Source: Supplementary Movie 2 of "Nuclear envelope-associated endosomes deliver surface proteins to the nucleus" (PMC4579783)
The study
The authors add a fluorescently labelled bacterial protein, Pseudomonas exotoxin A (PE), to cultured human cells and follow where it goes inside the cell after it is taken up by endocytosis.

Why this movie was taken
It is used to measure the movement of PE-containing vesicles in different parts of the cell. The matching figure legend gives MG63 human osteosarcoma cells, no knockdown or drug, incubated for 1 h with green-fluorescent (488) PE and then imaged live on a spinning disk confocal every 0.5 s for 5 min. The movie opens with a text card, followed by a single panel. White/grey signal is PE; there is no nuclear or membrane marker. Three vesicles have drawn tracks: green (assigned by the authors to the nucleus area), red and blue (assigned to the cytoplasm). The coloured lines are overlays, not fluorescence. No scale bar or clock is seen in the frames supplied.

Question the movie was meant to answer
How do PE-containing vesicles move, and does their movement depend on where in the cell they are?

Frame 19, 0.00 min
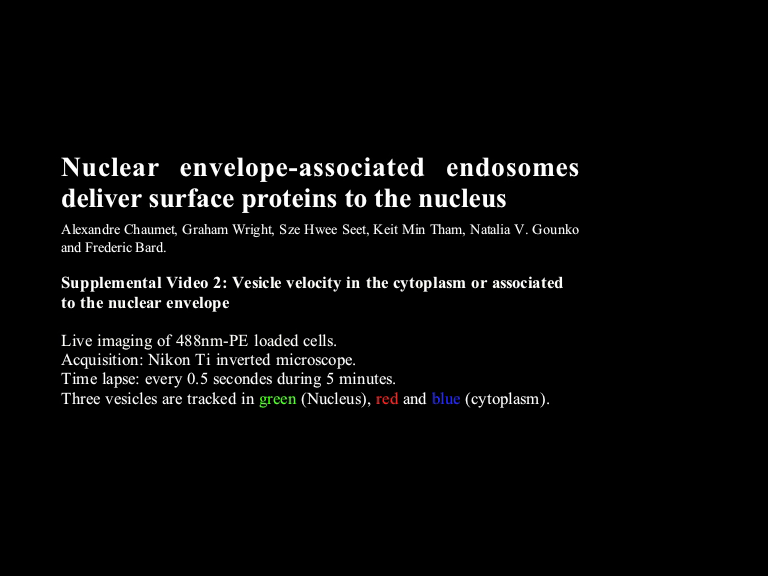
Cultured human MG63 osteosarcoma cells have been taking up Pseudomonas exotoxin A (PE), and the experiment asks how the vesicles carrying it move. From other work, PE binds the receptor LRP1 at the cell surface and is internalised into endosomes. Much of the toxin that acts travels backward through the Golgi to the ER and crosses into the cytosol, where it blocks protein synthesis by ADP-ribosylating elongation factor 2; other cargo is sent to lysosomes. Endosomes generally move in bursts along microtubules, with dynein pulling toward the cell centre and kinesins toward the periphery, and pause when motors detach, oppose each other or the vesicle is tethered.

After 1 h of uptake, PE probably occupies a mixed endosomal population. One tracked vesicle is assigned to the nucleus area and two to the cytoplasm. If vesicles near the nucleus are held at the envelope, they should wander less than free ones, though slow movement alone would not prove attachment, and without a nuclear marker the assignment rests on the authors.

No cell is visible yet: this frame is a text card, so it says nothing about the starting state of the vesicles. Its title, linking endosomes to nuclear delivery, is the authors' conclusion, which this movie has still to support.

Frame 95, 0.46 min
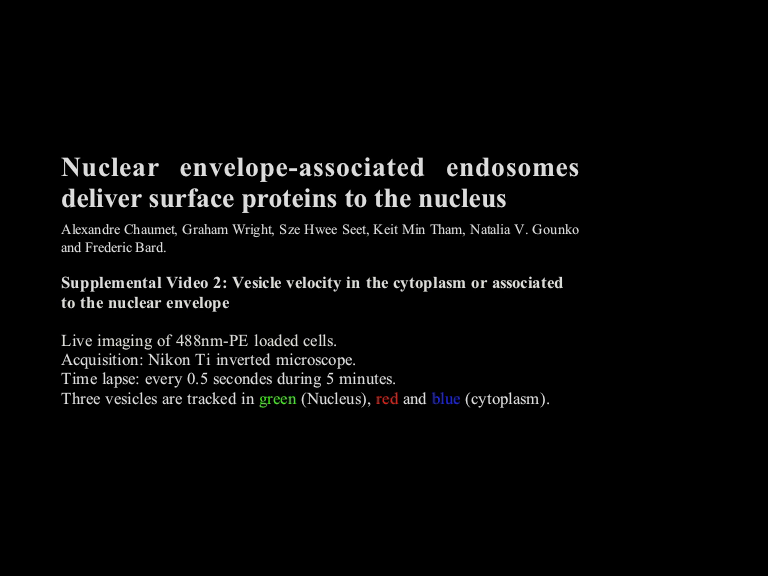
The cells and their PE-containing vesicles are still out of view, so nothing can be said yet about how the vesicles move. Only the text card is present, and its slight dimming is a fade between title and recording, not a loss of PE fluorescence. The 0.46 min on the label therefore does not count as time in the cell's life, and vesicle timing should be counted from the first image of the cell.

The stated sampling does set what can be learned. In other cells, motor-driven endosomes run at roughly a micrometre per second, so a vesicle carried along a microtubule would shift about half a micrometre between images taken 0.5 s apart. Runs and pauses should be separable, and five minutes is long enough to tell a persistently confined vesicle from one that is only pausing briefly.

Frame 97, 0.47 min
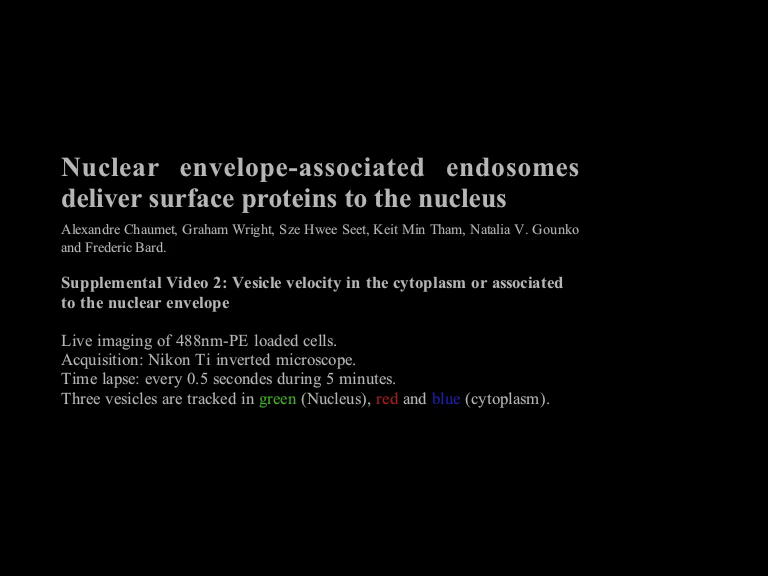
The MG63 cells and their PE-containing vesicles are still out of view. The title card is only fading further, so this interval adds nothing about vesicle movement and says nothing about PE fluorescence.

The card does describe the first vesicle in two ways, as "associated to the nuclear envelope" and simply as "Nucleus", and these are different biological claims. A PE vesicle lying over or under the nucleus in a flat cell can look nuclear in a single optical plane without touching the envelope. Attachment would be better supported if the vesicle stayed close to one point on the nuclear edge and shifted together with the nucleus, while cytoplasmic vesicles in the same cell kept making directed runs. With only three tracked vesicles, the recording can illustrate such a difference but cannot show how common it is.

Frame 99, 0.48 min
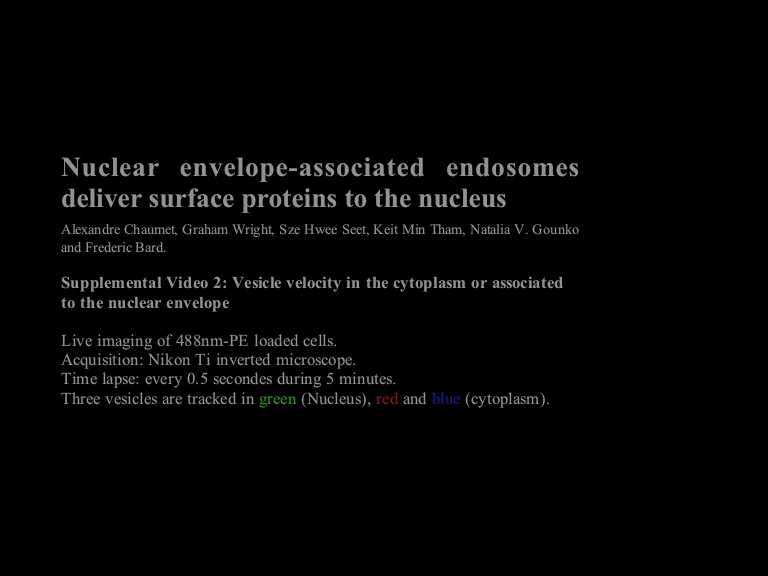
The MG63 cells and their PE-containing vesicles are still not in view, because the title card is only fading further. This interval therefore gives no evidence about vesicle movement or the amount of PE in the cells.

One caution applies before the vesicles appear. The 488 signal reports the dye attached to PE, so a moving spot marks a compartment carrying labelled cargo, but does not identify it as an early endosome, late endosome or lysosome. The dye could also remain after proteases have cut the toxin. A difference in speed between the nuclear and cytoplasmic vesicles could thus reflect different compartment types with different motors, as well as tethering at the nuclear envelope, and this movie has no second marker to separate these.

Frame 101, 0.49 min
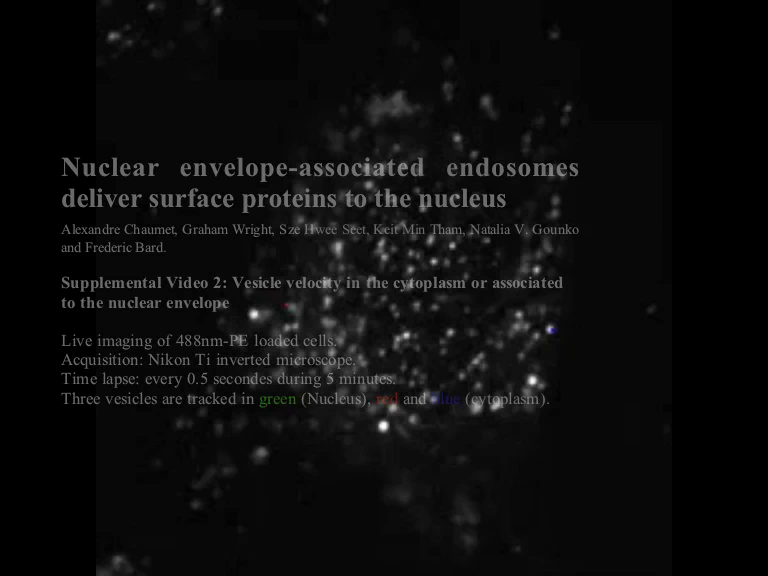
The MG63 cell comes into view with its internalised PE packed into many separate vesicles, as expected after an hour of endocytosis. Roughly two hundred puncta of unequal brightness crowd one central cell, with sparser ones around it that may belong to its thinner margins or to neighbours. The brightest probably hold more toxin, perhaps because smaller endosomes have fused, although clusters below the resolution limit would look the same. A hazier patch near one end could be clustered or out-of-focus vesicles.

No clear vesicle-free nuclear outline stands out. PE vesicles may therefore lie above, below or against the nucleus in this optical section, so position alone cannot show envelope attachment. Diffuse PE inside the nucleus cannot be judged while the image is still fading in. Marks for the two cytoplasmic vesicles lie on opposite sides of the cell; the nuclear track is not yet distinguishable. This is the starting arrangement, with no movement to read yet.

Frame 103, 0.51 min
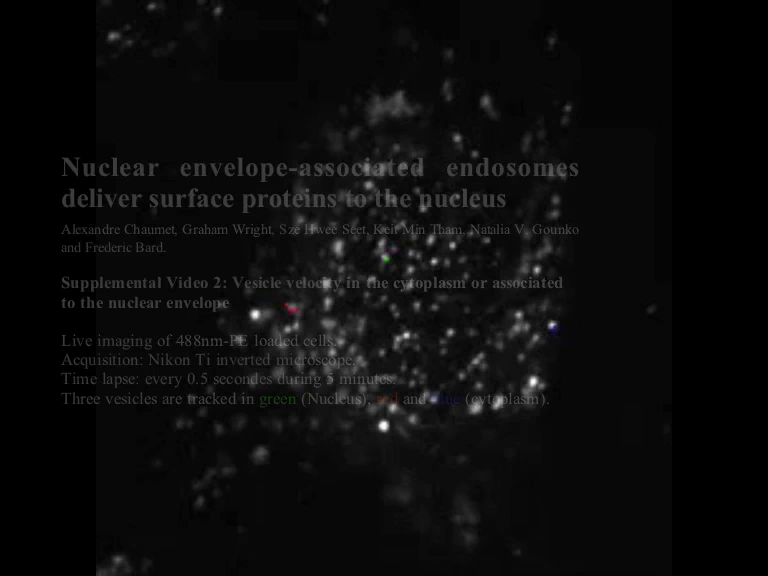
The PE vesicles are mostly holding position while a few shift, the mixture expected if only some are coupled to active motors at any moment. The cytoplasmic vesicle beside the bright, isolated punctum has made a short step toward the crowded cell centre. Dynein could pull it inward along a microtubule, but one step this small could equally be jiggling or a brief reversal. The other cytoplasmic vesicle, at the opposite margin, has barely moved, so a cytoplasmic location does not guarantee a run over so short a time.

The authors' nuclear track can now be placed. It starts among the sharp, separate puncta of the central region, so by their assignment the nucleus lies within this vesicle-rich area. That fits vesicles lying over, under or against the nucleus, without showing which. Its track is still only a dot, too short to show confinement. Because the image is still fading in, brightness changes say nothing about PE content.

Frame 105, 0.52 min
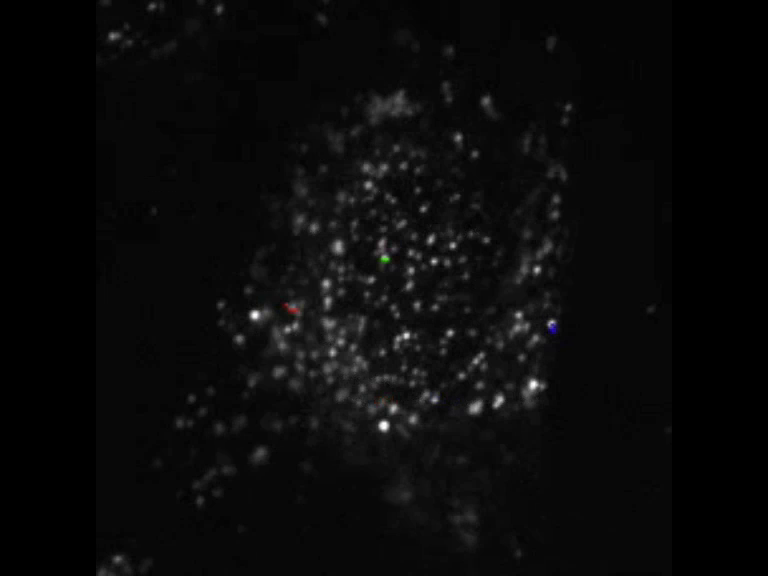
The vesicles are mostly paused over this short interval. The cytoplasmic vesicle near the bright, isolated punctum has not continued its inward step: its track has hardly lengthened, so that step now looks more like a brief shift or jiggle than the start of a sustained dynein-driven run. The nuclear-area vesicle and the other cytoplasmic one also stay almost in place, so no difference between locations has emerged yet.

With the title gone, the cell's layout is clearer. In the central region around the nuclear-area track, small, sharp PE vesicles sit on a dark background, while many flanking vesicles are larger and hazier. The nucleus probably lies here, excluding the out-of-focus vesicles that thicken the surrounding cytoplasm and leaving a thin layer against or near its surface. That makes the authors' assignment plausible but does not prove attachment. No diffuse PE haze stands out between these puncta, although dilute toxin could fall below this display's contrast.

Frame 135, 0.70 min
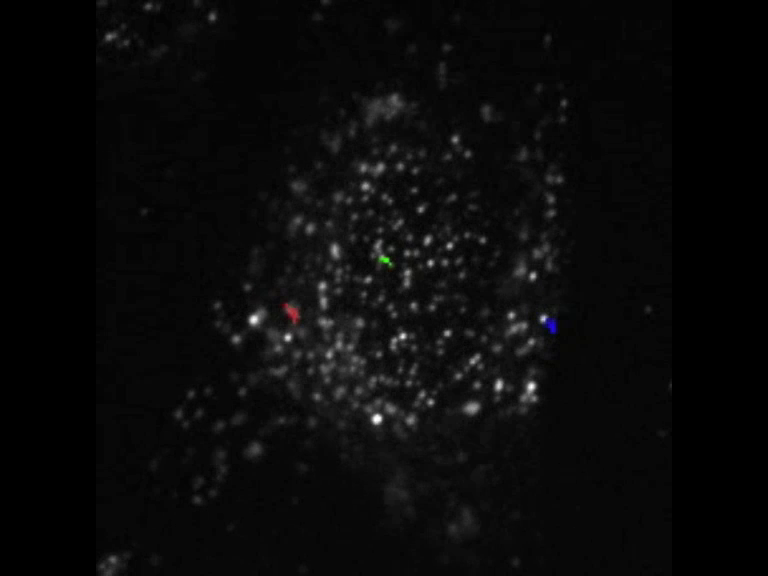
The PE vesicles are behaving differently by region: those over the presumed nucleus keep their spacing, while some in the surrounding cytoplasm change places. The small, sharp central puncta hold nearly the same pattern throughout, and the nuclear-area vesicle leaves only a stub of track. By contrast, the cytoplasmic vesicle near the bright punctum turns sideways after its inward step, so its track folds into a patch. That fits repeated motor attachment and reversal, or jiggling within a crowded cytoskeleton, better than a sustained run. Just beside it, two sharp puncta draw together into a single bright spot; fusion would do this, but so would one vesicle sliding over the other. The other cytoplasmic vesicle lingers at the margin, then steps inward at the end. An untracked bright vesicle near the lower edge creeps inward past its neighbours.

All spots, including isolated ones outside the cell, drift together by a distance comparable to the nuclear-area track, so that vesicle's own movement may be even smaller. Tethering to the envelope would explain this stillness, but so would confinement in thin cytoplasm or lack of active motors.

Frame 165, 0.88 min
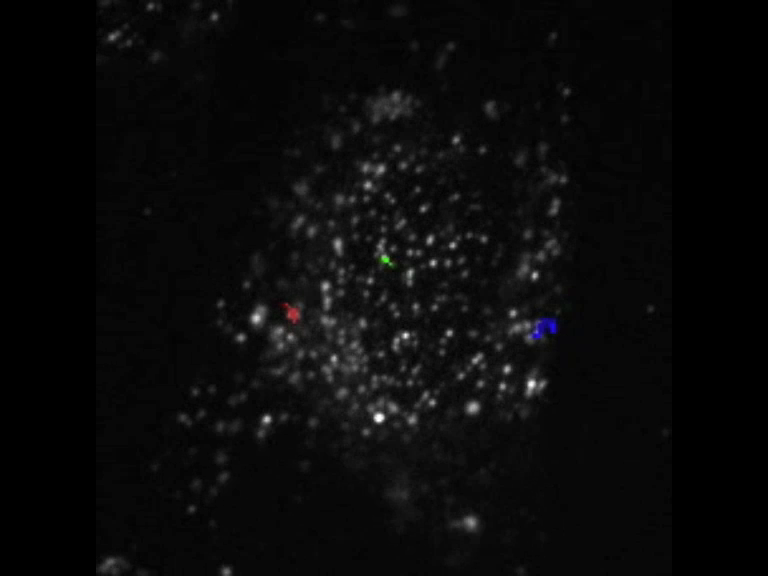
The cytoplasmic PE vesicles now include one making a clear directed run: a sharp, untracked vesicle travels in a nearly straight line from the crowded flank along the lower edge of the cell, covering about eight times its own width in roughly 12 s before slowing. Motor transport along a microtubule is the likely cause, since jiggling would not hold one direction so long. The tracked vesicle at the opposite margin shows the stop-and-go version, hopping inward and then staying at its new site while its track thickens. The other tracked cytoplasmic vesicle only fills in its existing patch.

In the sparse region beside the cell, an untracked vesicle advances toward the cell body, sharpening and leaving a dimmer companion behind. Near the lower margin, the bright vesicle that was creeping inward lengthens and resolves into two that draw apart, the leading one continuing inward. Both could be endosome fission, or overlapping vesicles separating.

The nuclear-area vesicle and most of its neighbours keep their arrangement beyond the shared drift, strengthening the regional contrast, although a vesicle near the upper edge of the presumed nucleus hops a little way outward. Still, one confined cytoplasmic vesicle shows that stillness alone does not identify nuclear tethering.

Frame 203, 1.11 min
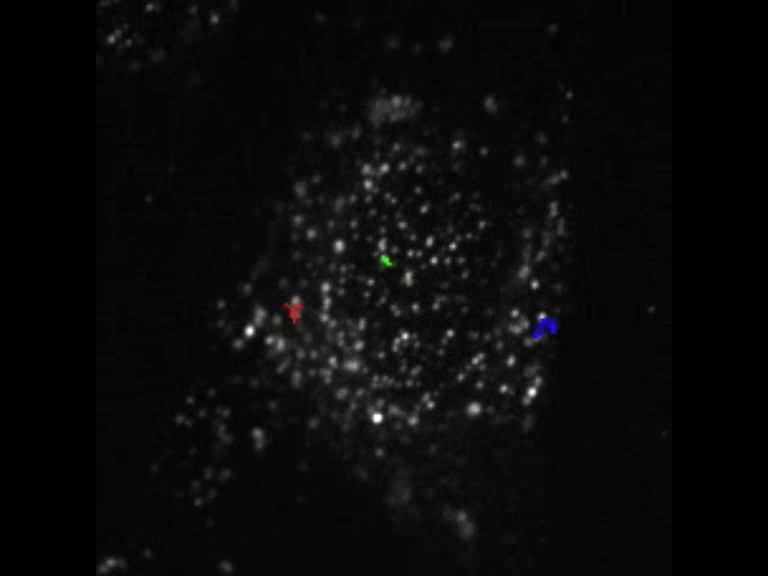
The PE vesicles are moving in both directions through the cytoplasm, while the layer over the presumed nucleus stays nearly fixed. In the sparse region beside the cell, the bright vesicle that had advanced toward the cell body reverses and moves back until it lies against the dimmer companion it had left, itself dimming. Kinesin and dynein acting on the same cargo would do this, though the movie cannot identify the motors. Below the cell, a sharp vesicle continues outward away from the body.

The tracked cytoplasmic vesicle near the bright punctum adds short sideways branches to its patch, one along a new arm and then back, so it explores locally without travelling far. The bright punctum next to it separates from a dimmer neighbour, either by fission or because two overlapping vesicles moved apart. The other cytoplasmic vesicle mostly retraces its existing arch.

The nuclear-area track grows by one small step, less than a vesicle's width, and stays the most compact. Most of its neighbours keep their spacing, but one toward the far side of the presumed nucleus shifts by about two vesicle widths. The difference is therefore one of degree: all three tracked vesicles are still confined, the nuclear-area one most tightly.

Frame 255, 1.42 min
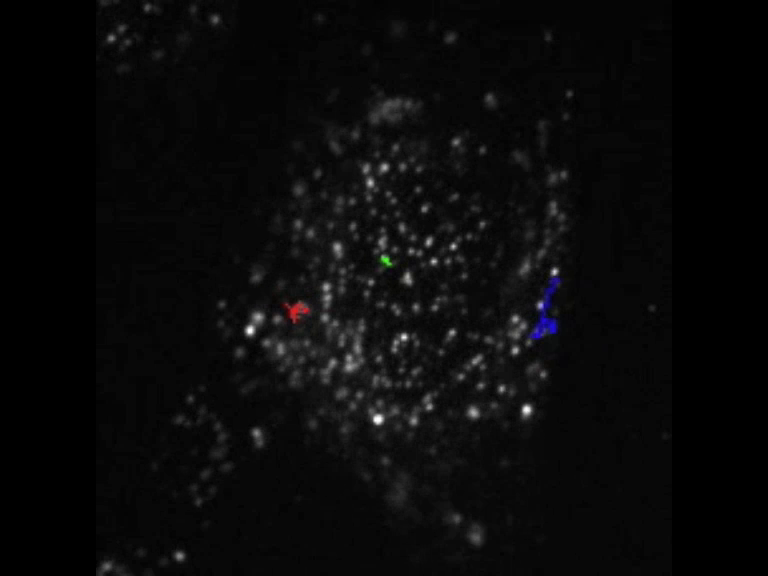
The cytoplasmic PE vesicle at the far margin has broken out of confinement and made a directed run, the clearest sign yet of active transport by a tracked vesicle. Its track grows from the arch as a nearly straight line, fast at first and then slower but without reversing, behind a bright punctum. Its earlier confinement was therefore only a pause.

The run follows the cell margin, parallel to a file of other PE vesicles, and the bright vesicle lower on that margin moves the opposite way, leaving a dimmer neighbour. Microtubules running along the edge, serving both motor directions, would explain this, though none are labelled and the motor cannot be named.

The other cytoplasmic vesicle adds only a short late branch toward the cell centre. The nuclear-area track barely changes, and its neighbours keep their pattern. That widens the regional contrast, but a long pause can end in a run, so its stillness could still be a pause rather than tethering.

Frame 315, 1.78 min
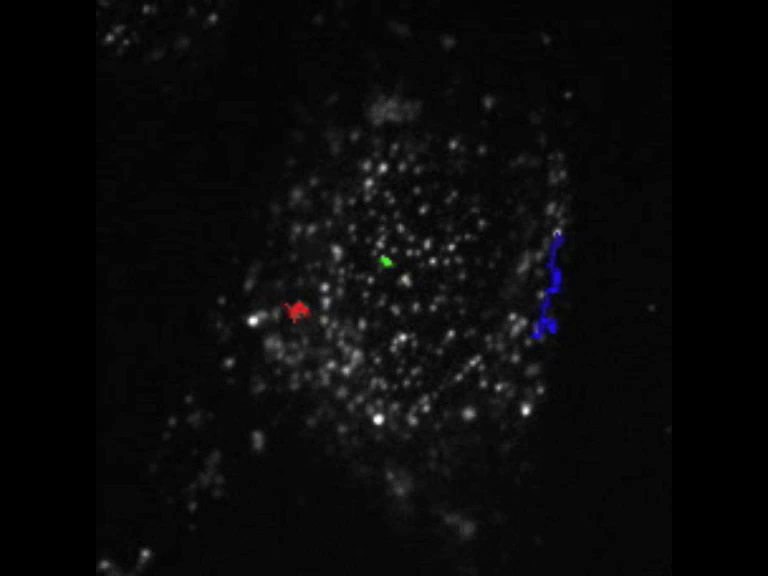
The cytoplasmic PE vesicle at the far margin completes a full cycle of transport: its earlier run stalls, then resumes in the same direction. Its track first thickens into a patch at the end of the first run, then extends in a new burst that slows toward the end. Motors that stall or detach and then re-engage, probably on the same or a parallel microtubule, would produce this, and keeping direction argues against diffusion. Farther along the same margin, a small vesicle leaves the file and travels the opposite way, toward the tracked vesicle, so this edge carries traffic in both directions.

Near the other tracked vesicle, which still only fills in its patch, the bright punctum closes up on its dimmer neighbour again. My earlier fission reading is therefore weaker: these two may simply be passing or touching. Beyond the cell's lower end, a hazy vesicle moves inward until it overlaps another.

The nuclear-area vesicle and most of its neighbours hold their arrangement throughout this second run. Such prolonged stillness across many vesicles makes a shared restraint more likely than chance pauses, but does not identify the nuclear envelope as the anchor.

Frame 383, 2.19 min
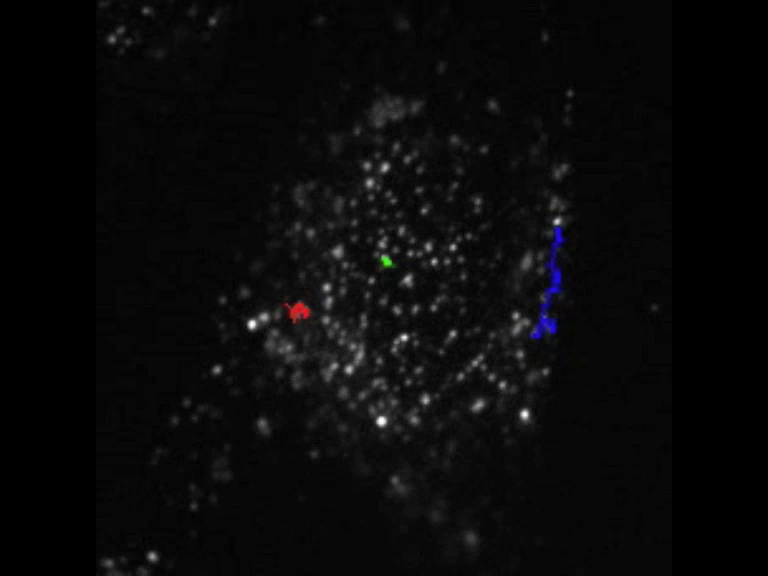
The cytoplasmic vesicle at the far margin has mostly stopped after its second run, and its track lengthens only slightly at the same end. Its motors have probably stalled or detached, but it is not sliding back. Ahead of it, two small PE vesicles travel outward one behind the other and stop in line with a third. One had probably just come inward along the same edge, which supports a shared path serving both directions, presumably a microtubule or a bundle of them.

Untracked vesicles elsewhere are just as varied. One beside the cell moves outward, then holds. Another, probably in a neighbouring cell, jumps away from its companion and returns more slowly, the clearest single-vesicle reversal so far. The bright punctum near the other tracked vesicle again resolves into two, so closing up earlier did not mean fusion. The overlapping hazy pair beyond the lower end also separates.

The nuclear-area track makes only a tiny step and most of its neighbours keep their pattern. One vesicle toward the far side of the presumed nucleus, however, hops by about four vesicle widths and settles beside another. Central vesicles are therefore not all fixed, and the paused marginal vesicle shows that stillness occurs in cytoplasm too; what differs is how often and how far they move.

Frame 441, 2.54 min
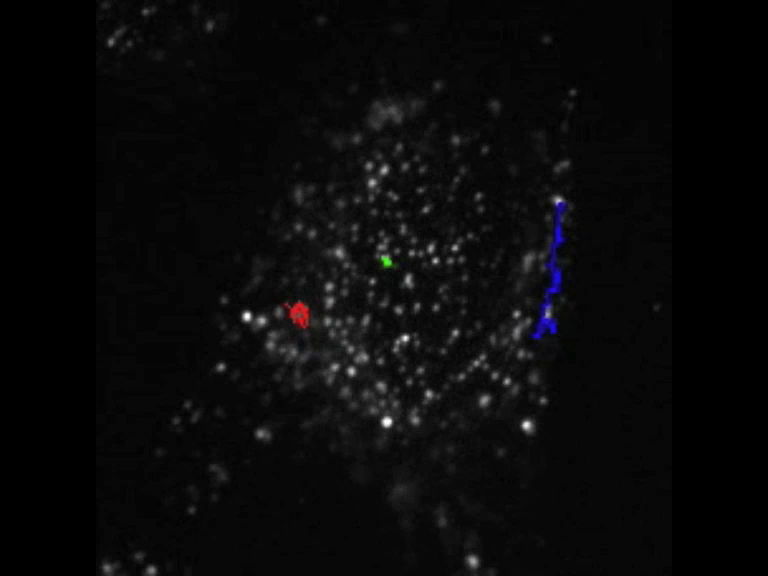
The cytoplasmic vesicle at the far margin sets off again, a third bout of transport in the same direction. After a brief hold it makes a quick hop, then creeps forward more slowly until it reaches the place where a hazier PE vesicle had been; whether the two fused or overlap cannot be told. Motors probably re-engaged on the same edge-aligned track, while the bright vesicle lower on this margin shifts the opposite way by more than the shared drift. Beyond the cell's lower end, a hazy vesicle moves outward and sharpens.

The other cytoplasmic vesicle makes a small loop to one side of its patch about midway through, widening its explored area without escaping. The nuclear-area track shows no growth, and its neighbours keep their spacing. The two cytoplasmic vesicles therefore differ from each other almost as much as from the nuclear one, so location alone does not set mobility.

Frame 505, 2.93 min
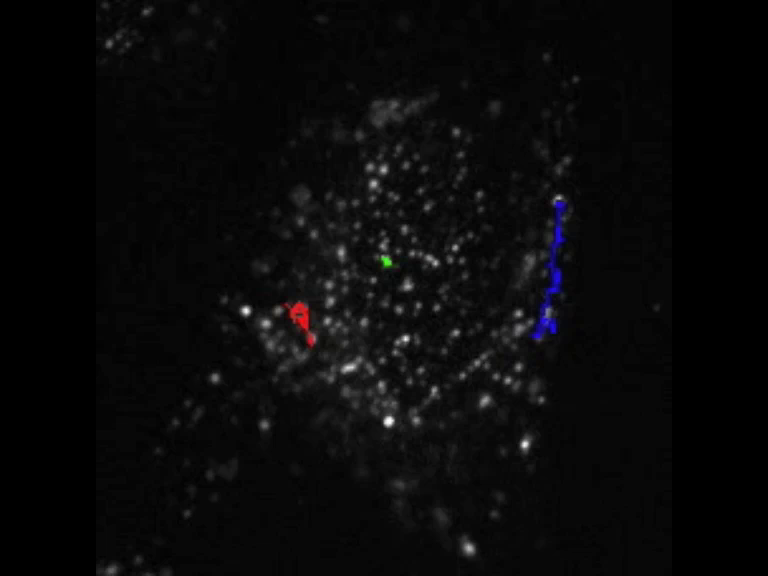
The long-confined cytoplasmic vesicle finally escapes, so its stillness was reversible: its track shoots a narrow tail from the patch toward the vesicle-dense cytoplasm below, quickly at first, then settles with the PE punctum at the new end. Motor engagement, or release from a local tether or cytoskeletal cage, would explain this hop, which skirts the presumed nucleus rather than heading for it. Just below, separate PE vesicles draw into a bright, elongated row, probably lined up or clustered on one filament, though fusion cannot be excluded.

At the far margin, the previously running vesicle now pauses, while the bright one lower down keeps moving steadily the opposite way.

The nuclear-area track does not grow, yet a nearby vesicle in the same region closes up on its neighbour and stays beside it, and another near the upper edge of the presumed nucleus makes a single quick hop of about three vesicle widths to the end of a small column, then holds. Most central vesicles still keep their spacing, but any restraint there allows occasional hops. Fast movement ending in an abrupt stop could mean a vesicle being captured near the envelope, though the same sequence occurs in the cytoplasm.

